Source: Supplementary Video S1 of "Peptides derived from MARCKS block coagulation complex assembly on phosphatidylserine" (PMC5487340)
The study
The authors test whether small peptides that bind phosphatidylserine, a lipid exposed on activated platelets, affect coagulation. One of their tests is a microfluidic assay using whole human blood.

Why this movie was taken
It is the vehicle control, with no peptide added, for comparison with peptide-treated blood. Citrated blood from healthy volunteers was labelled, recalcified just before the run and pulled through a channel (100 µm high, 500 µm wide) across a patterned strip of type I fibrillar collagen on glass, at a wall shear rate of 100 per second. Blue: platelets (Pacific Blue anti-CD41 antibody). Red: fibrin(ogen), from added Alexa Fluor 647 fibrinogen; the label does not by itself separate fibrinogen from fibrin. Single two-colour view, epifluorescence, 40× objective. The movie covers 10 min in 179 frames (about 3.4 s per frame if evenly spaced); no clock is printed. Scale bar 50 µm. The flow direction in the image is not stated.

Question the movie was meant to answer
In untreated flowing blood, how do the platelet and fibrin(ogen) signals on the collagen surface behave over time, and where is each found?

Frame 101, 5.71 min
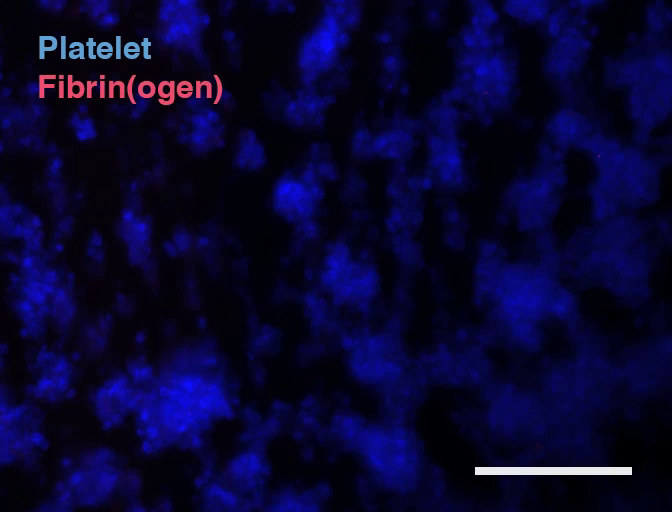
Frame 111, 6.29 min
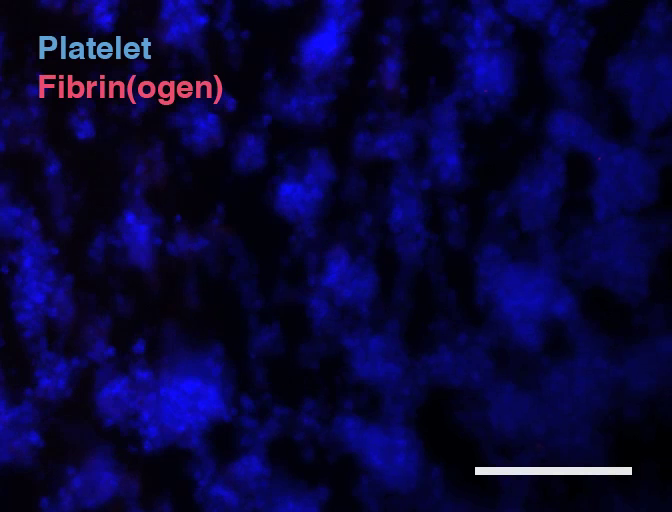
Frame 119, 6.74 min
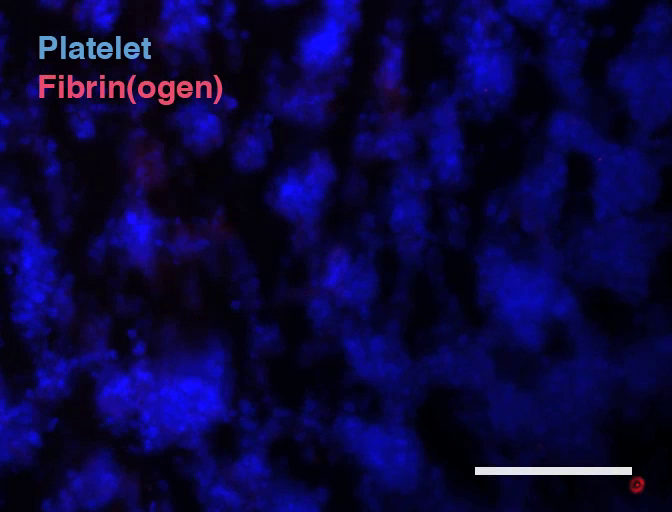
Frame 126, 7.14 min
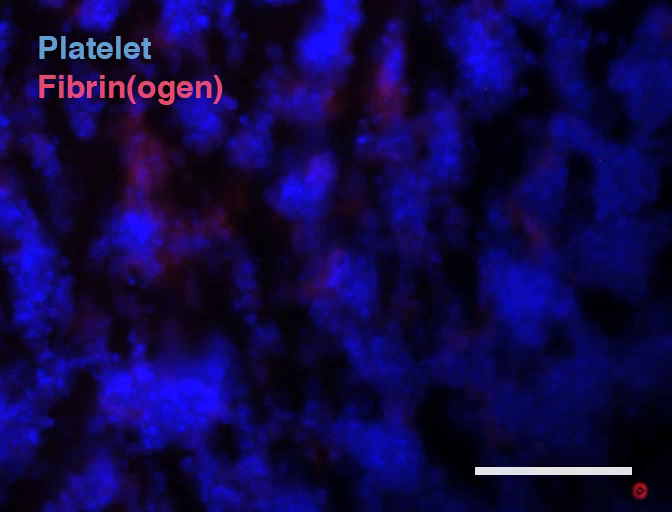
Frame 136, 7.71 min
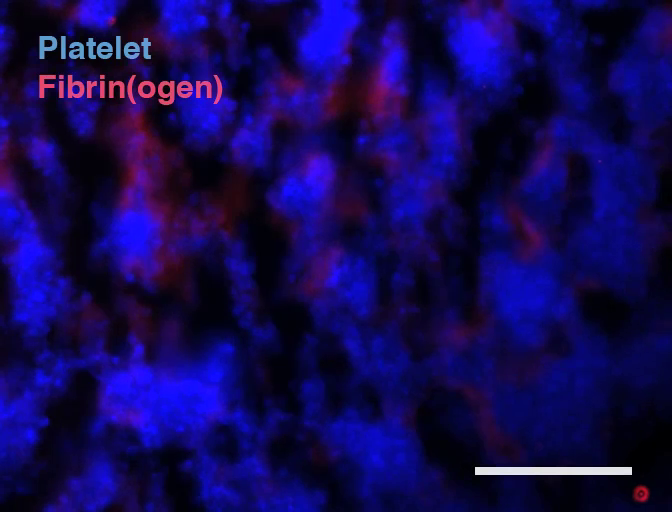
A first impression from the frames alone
Fibrin(ogen) starts on a subset of dim platelet patches, and neither thrombus size nor loose packing predicts where. Frames: the first retained signal (6.3-6.9 min) lies on faint, hazy platelet patches. The largest thrombus stays almost free of it, and so does the nearby granular column in which single platelets can be resolved. Loose packing alone therefore does not explain the onset sites. Established knowledge: only some collagen-adherent platelets become procoagulant, exposing phosphatidylserine and often spreading or ballooning. Inference: the dim patches may be rich in such platelets, or they may lie on collagen, tissue factor or contact-activating sites with better retention of thrombin.

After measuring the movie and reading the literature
Early clot protein begins on few platelet patches
In one view of flowing blood, the clot protein first appeared in eight spots rather than on the biggest clump; six of the eight were gaining platelet signal quickly just then, but dimness did not reliably predict the spots and nothing in the movie shows that their platelets are of a special type.

What cannot be tested comes first. Nothing labels phosphatidylserine or collagen, the red label does not separate fibrin from fibrinogen, the file changes only every ~17 s, and the sole other movie makes almost no fibrin. The cause proposed by the first reader therefore stays open.

What is seen is a focal start. After colour leakage is removed, red rises at eight sites at frames 112-118 (about 6.2-6.6 min), among them a patch above a small aggregate, a branch beside it and a narrow column. The largest thrombus and the granular column follow at 121-126, weakly: by frame 136 the patch reads 63, the column 54, and those two 12 each. Size does not predict onset (rho -0.05 over 102 aggregates). These parts of the claim hold.

"Dim" is weaker. Six of eight sites were below the platelet median, which chance would often give (p 0.29). Shifted copies are as dim (p 0.46), onset is spread evenly over the upper four brightness quintiles, and the next places to light are brighter than chance (p 0.036). Five of 51 dimmer and none of 51 brighter aggregates were early (p 0.056). "Hazy" is not supported.

Six of eight sites were gaining platelet signal fast around onset; two were not. Against shifted copies the gain is about double or more, survives drift correction, and recurs in the next wave of onset (p 0.002). Against it: the two later waves show no such excess before onset, the clearly pre-red window depends on threshold, only 6 of 38 fast-growing patches lit early, and the aggregate-level correlation is weak. I found this by looking, in one field. Local thrombin acting on both platelets and fibrinogen would explain it, as would fibrinogen binding to new platelets; both are inference.

The peptide movie offers indirect evidence on phosphatidylserine. Its phosphatidylserine-binding peptide also starts in foci but on the brightest platelets, against dim patches being the rich ones, though that field is different and inhibited.

The paper describes a mesh on adherent platelets and plots field averages; I found no onset map in Figs 3 and 4 or S5 and S6 or the passages read. Nearest is PMC2861630: punctate factor Xa on phosphatidylserine-exposing platelets with widespread fibrin(ogen). What is left is an onset map of one field and an unconfirmed lead. It needs raw data from several fields and an early phosphatidylserine label.

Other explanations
1. First reader's rival: dim patches rich in PS-exposing, spread or ballooned platelets (about 20%). For: established knowledge of procoagulant subpopulations; annexin V and both MARCKS ED peptides suppress fibrin, so PS is needed somewhere. Against: no PS label here; dimness not significant; in S2 the PS-binding peptide favours bright aggregates and labels almost all adherent platelets. S2 is a different, inhibited field, so this is not excluded.
2. Platelet-bound or trapped fibrinogen rather than fibrin, on newly activated platelets through integrin alphaIIb-beta3 (about 20%). For: the label does not separate them; red accompanies platelet gain. Against: the late signal becomes a field-wide mesh, and the vehicle clot is fibrin by SEM.
3. Local collagen, contact activation or flow shelter (about 15%). For: early red lies to the left, where baseline red was higher (rho with x -0.35 at frames 121-124). Against: nothing direct; collagen and flow were not imaged.
4. Focus, display or codec artefact (about 5%). Compression makes onset stepwise and hides weak red, but the places stay put and keep brightening; blur does not explain dimness.

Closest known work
Nearest: PMC2861630 (opened, passages), Berny 2010: whole blood with tissue factor at 200/s over fibrinogen; FXa in punctate spots overlapping PS-exposing platelets, fibrin(ogen) covering the thrombus with low annexin overlap (0.17); focal thrombin formation then spread is proposed. Same: venous shear, focal start then spread. Differs: fibrin(ogen) localised after perfusion, tissue factor added. Left as new: only the onset map in time and the unconfirmed link to platelet gain (6 of 8 sites, one field).
PMC7368055 (opened, passages): collagen microspots; platelet adhesion primes later fibrin. Differs: the retrieved passages score per-spot values.
PMC13082137 (opened, passages): simulation; packing and flow set where gelation starts, earlier in denser plugs. Differs: a model; does not predict early onset on thin patches.
PMC6064720 (opened, passages): contact-pathway fibrin on collagen at ~300 s at low CTI; thrombin and fibrin at the activated platelet core. Same: lag. Differs: no onset map in the passages read.
PMC8608364, PMC7062866 (abstracts only): procoagulant and aggregating platelet subpopulations.

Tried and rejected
Dimness: shift p 0.46, 6 of 8 sites p 0.29 and the next wave brighter than chance. Thickness: early pixels thinner (r 13 against 31 px in platelet pixels) but shift p 0.32. Arrival time: shift p 0.64. Haze: B-matched sharpness not lower. Growth as a general rule: fails in the frame-126 and frame-131 waves. Drift as the source of growth: excess remains after registration. Flow direction from tile displacements: median zero, so upstream/downstream untested. Blue saturation: 0.2-0.5% of pixels at frames 115-121, too few to matter.

